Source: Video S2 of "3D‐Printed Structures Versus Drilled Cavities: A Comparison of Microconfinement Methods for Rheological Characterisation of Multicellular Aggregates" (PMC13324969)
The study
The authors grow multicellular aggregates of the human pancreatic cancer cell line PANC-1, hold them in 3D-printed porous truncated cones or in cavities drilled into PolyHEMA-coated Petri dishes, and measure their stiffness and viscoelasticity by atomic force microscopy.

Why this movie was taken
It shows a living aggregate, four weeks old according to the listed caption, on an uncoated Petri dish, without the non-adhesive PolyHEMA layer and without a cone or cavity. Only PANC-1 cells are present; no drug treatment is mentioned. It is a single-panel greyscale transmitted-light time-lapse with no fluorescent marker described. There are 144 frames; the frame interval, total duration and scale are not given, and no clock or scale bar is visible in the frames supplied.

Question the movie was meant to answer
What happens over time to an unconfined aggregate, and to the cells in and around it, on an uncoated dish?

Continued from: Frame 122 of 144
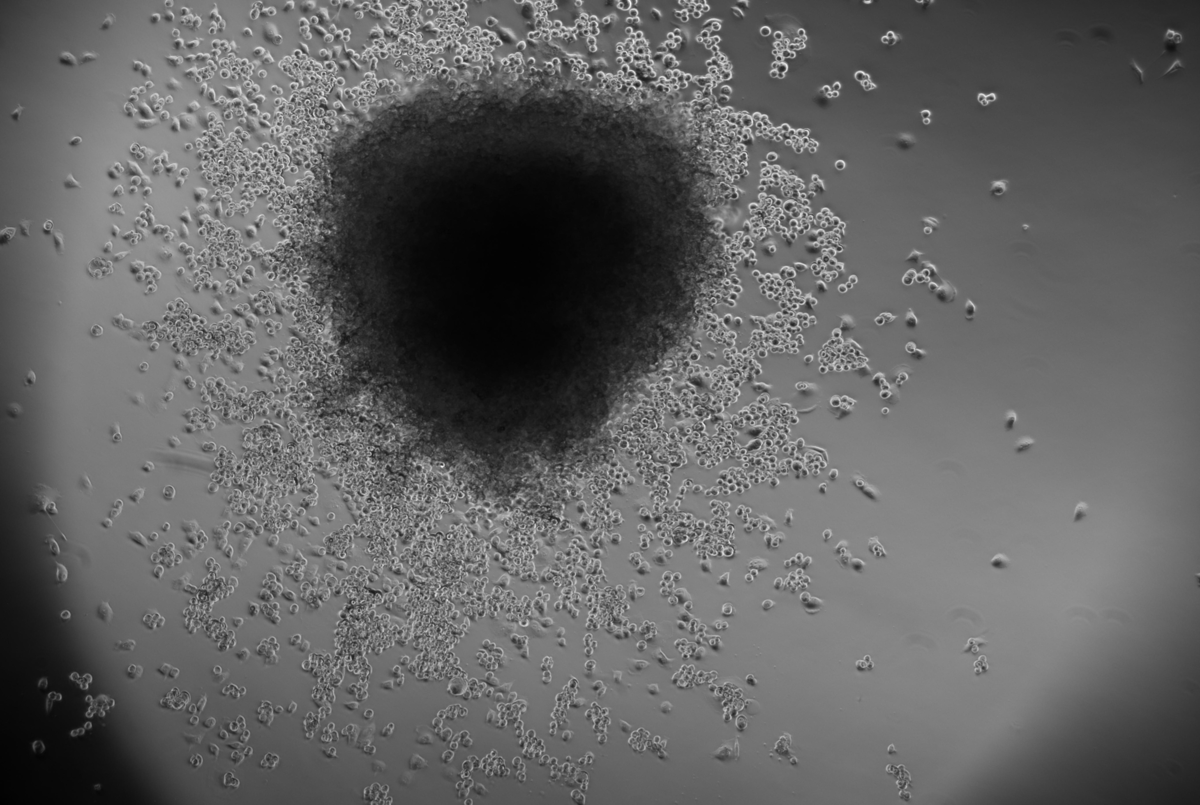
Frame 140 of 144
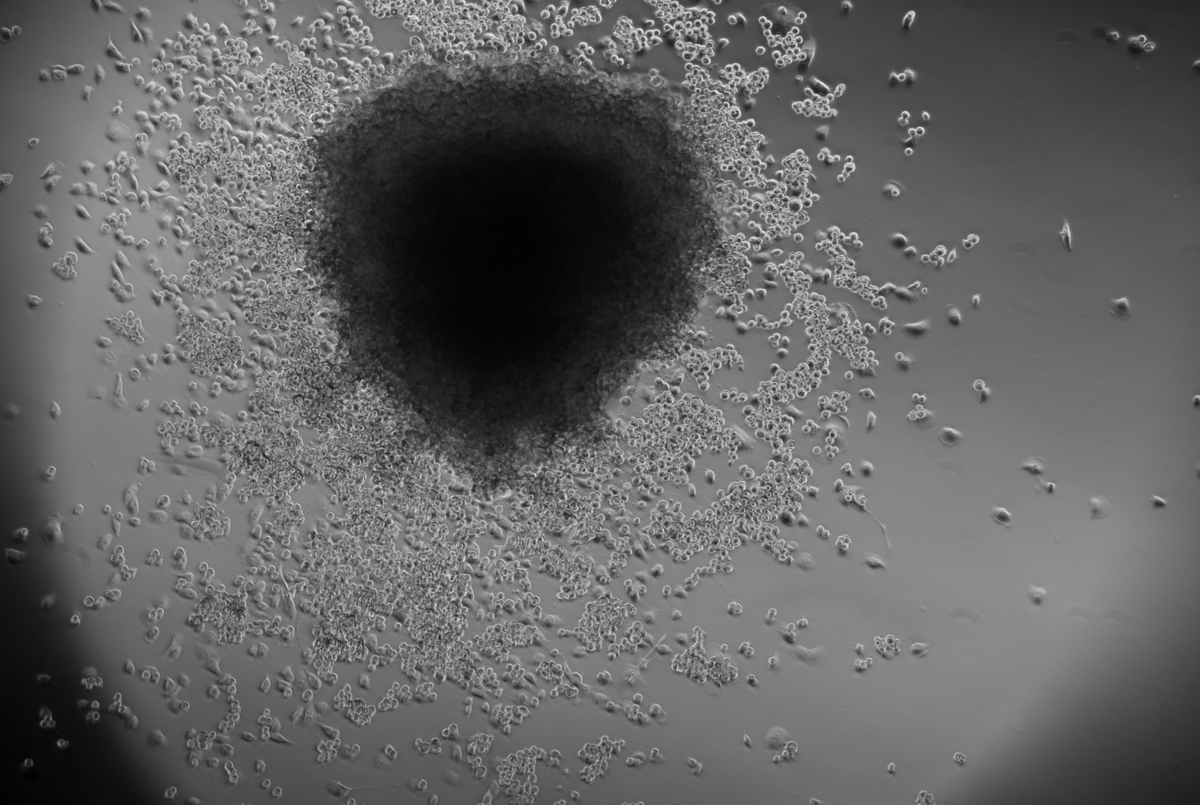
The core's lower flanks are now giving way, so loosening is no longer confined to an even outer rim. The grainy lower-left shoulder resolves into mostly loose cells, which supports my last reading of failing junctions or matrix there. On the lower right, a notch opens early in the interval and then persists, exposing bare plastic between core and fringe. Shed cells probably moved away, or tension in the core pulled its margin inward; either way, no cohesive wetting film spreads there. The core tapers more sharply below while its upper margin creeps upward, but the bulk stays intact.

Farther out, a bipolar, spindle-shaped cell now stands alone on the right; earlier in the interval a small particle disappeared from the dish as this cell reached it, so it probably picked the particle up while crawling. Beside the right collar, a cell that has flattened into a fan, with small round cells on top, trails a long, curved process, probably a retraction fibre or tether, since it first links the fan to another cell body. A second, larger flattened cell with a curved lamella lies close by. With more pointed cells at the upper left, this fits patchy adhesion and individual crawling. Many fringe cells remain round, however, so attachment is still partial and passive shedding probably continues.

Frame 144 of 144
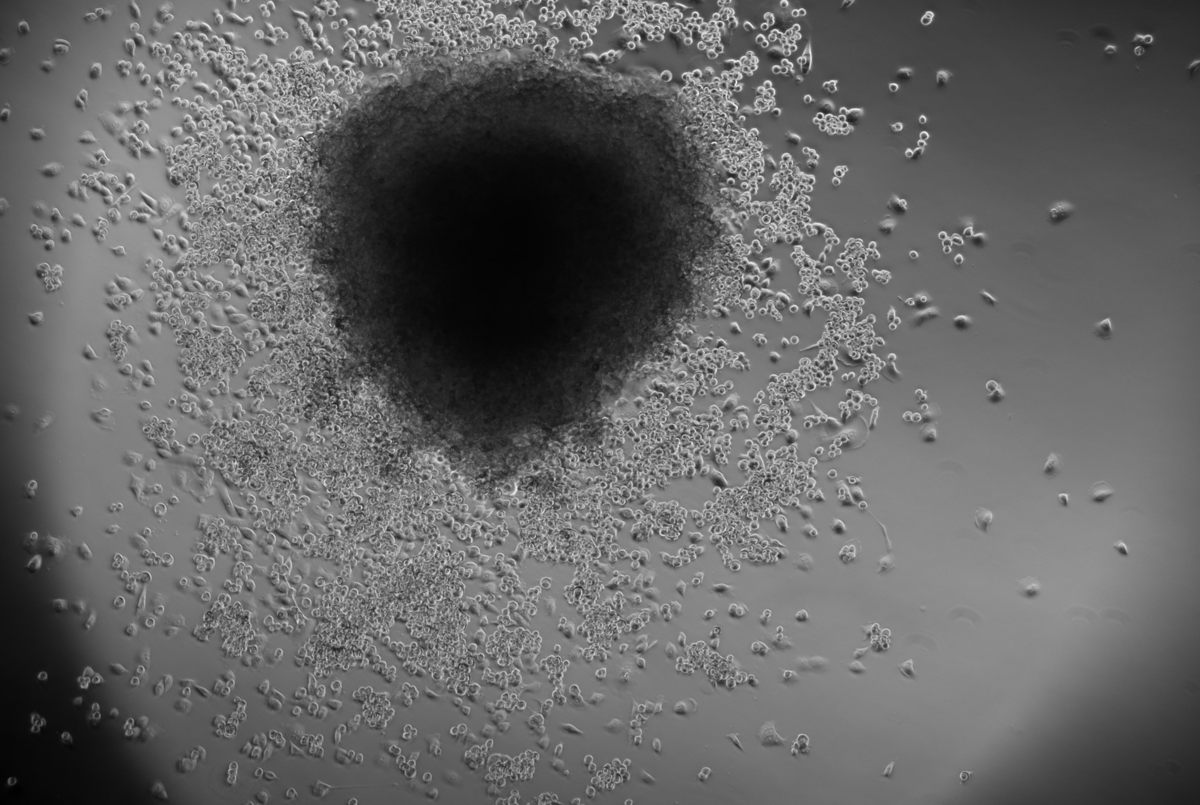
The aggregate ends the movie shedding and partly attached, with its bulk still cohesive. Over this short interval the core keeps its outline, while round cells creep into the lower-right notch and leave less plastic bare, so that gap was not the lasting separation I implied.

Adhesion is striking in one cell at the outer edge of the right collar, whose thin, fan-like sheet with a curved margin, already open at the start of the interval, becomes broader and better defined. It is probably a lamella, pushed out by actin and held by integrins, and many of the isolated outlying cells also show thin edges or tapered bodies. The lone spindle-shaped cell on the right takes a crawling step: it pushes a fan out at one end, then its body shortens toward that end within a frame or two and stays there, so its compact form looks like rear retraction rather than detachment. The long curved process persists, so its ends are probably held.

Overall, unconfined on bare plastic, this aggregate moved and disintegrated from its surface, by passive shedding plus individual crawling, with a few shed cells also seen dividing, without forming a cohesive wetting sheet.

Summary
A PANC-1 aggregate on bare plastic sets cell–cell and cell–matrix cohesion against integrin adhesion and actin traction, which this contrast cannot show directly. No frame interval is given, so times are frame numbers. At frame 1 rounded cells fringe an opaque core, and by frame 2 the aggregate has slid largely as one body, unanchored. Through frame 20 the fringe sheds clumps and rafts, probably by passive detachment, settling and drift. Between frames 20 and 38 some shed cells flatten or elongate, probably as they grip the plastic, and from about frame 50 isolated cells spread thin, disc-shaped lamellae and crawl in different directions. Rafts break up and regather as the loose population widens: cells cover roughly a sixth of the view outside the core at frame 20 and about half at frame 144. Far from the core, two spread cells round up and divide (frames 92–94 and 98–100), and their daughters spread and move apart by frame 122. By frame 140 the core's lower-left shoulder has loosened. At the end many isolated outer cells are spread or tapered, while most cells in the rafts and collar remain round. The core has crept up and left by nearly a third of its breadth. Its opaque heart has kept its size, but its semi-transparent margin has widened, enlarging its outline by about a sixth since frame 20.

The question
Largely answered. On uncoated plastic this aggregate neither stays compact nor spreads as a continuous sheet: its surface disperses while its core persists. Frames 1, 38, 68, 122 and 144 show this clearly. Some shed cells attach, spread, crawl and divide, so at least these are viable (frames 53–68, 92–104 and 104–122). Shape change is often reversible, as cells draw in to take a crawling step or to divide. The paper's companion movie of a three-week-old aggregate gives the same outcome faster per frame and more evenly: a smaller, more transparent mass disperses on all sides into individual cells, with its dark centre almost stationary.

The movie cannot apportion shedding, drift and crawling, or show whether the cells that stay round are viable. It also cannot attribute the outcome to the missing PolyHEMA or confinement, because neither movie has a coated control, and without timing or scale no speeds follow.

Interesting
1. The core keeps its opaque heart while shedding many cells, and its margin broadens. PANC-1 lacks E-cadherin (PMC4756684) and its spheres have few adherens junctions (PMC6659675), so matrix may do much of the holding, as fibronectin does in glioblastoma aggregates (PMC3184095). The wider margin could be slow flattening or loosened cells piled at the edge. Retention is clear; the cause is a guess. Side-view or light-sheet imaging, E-cadherin, N-cadherin and fibronectin staining, EdU, and separate calcium chelation and collagenase treatments would test this.

2. Shed cells differ in attachment: isolated cells tend to spread, crawl and sometimes divide, while cells in clumps mostly stay round. Dying cells, slow adhesion recovery after long 3D culture, neighbours competing for contact, or mixed epithelial–mesenchymal states could explain it. I am confident of the variation and of the two divisions, not of the cause. Viability dyes, paxillin and vimentin staining, fibronectin coating and integrin blockade would separate these.

3. The core creeps upward and left, while early rafts lie mainly below and left. Particles on the dish stay fixed meanwhile, so the movement is real. Uneven traction could pull the core, as in motile spheroids elsewhere, or currents or dish tilt could move it; active motion is uncertain. The three-week core hardly moves, perhaps because its cells attach earlier and more evenly. Dish-bound beads, dish rotation, traction microscopy, blebbistatin and PolyHEMA controls would test it.

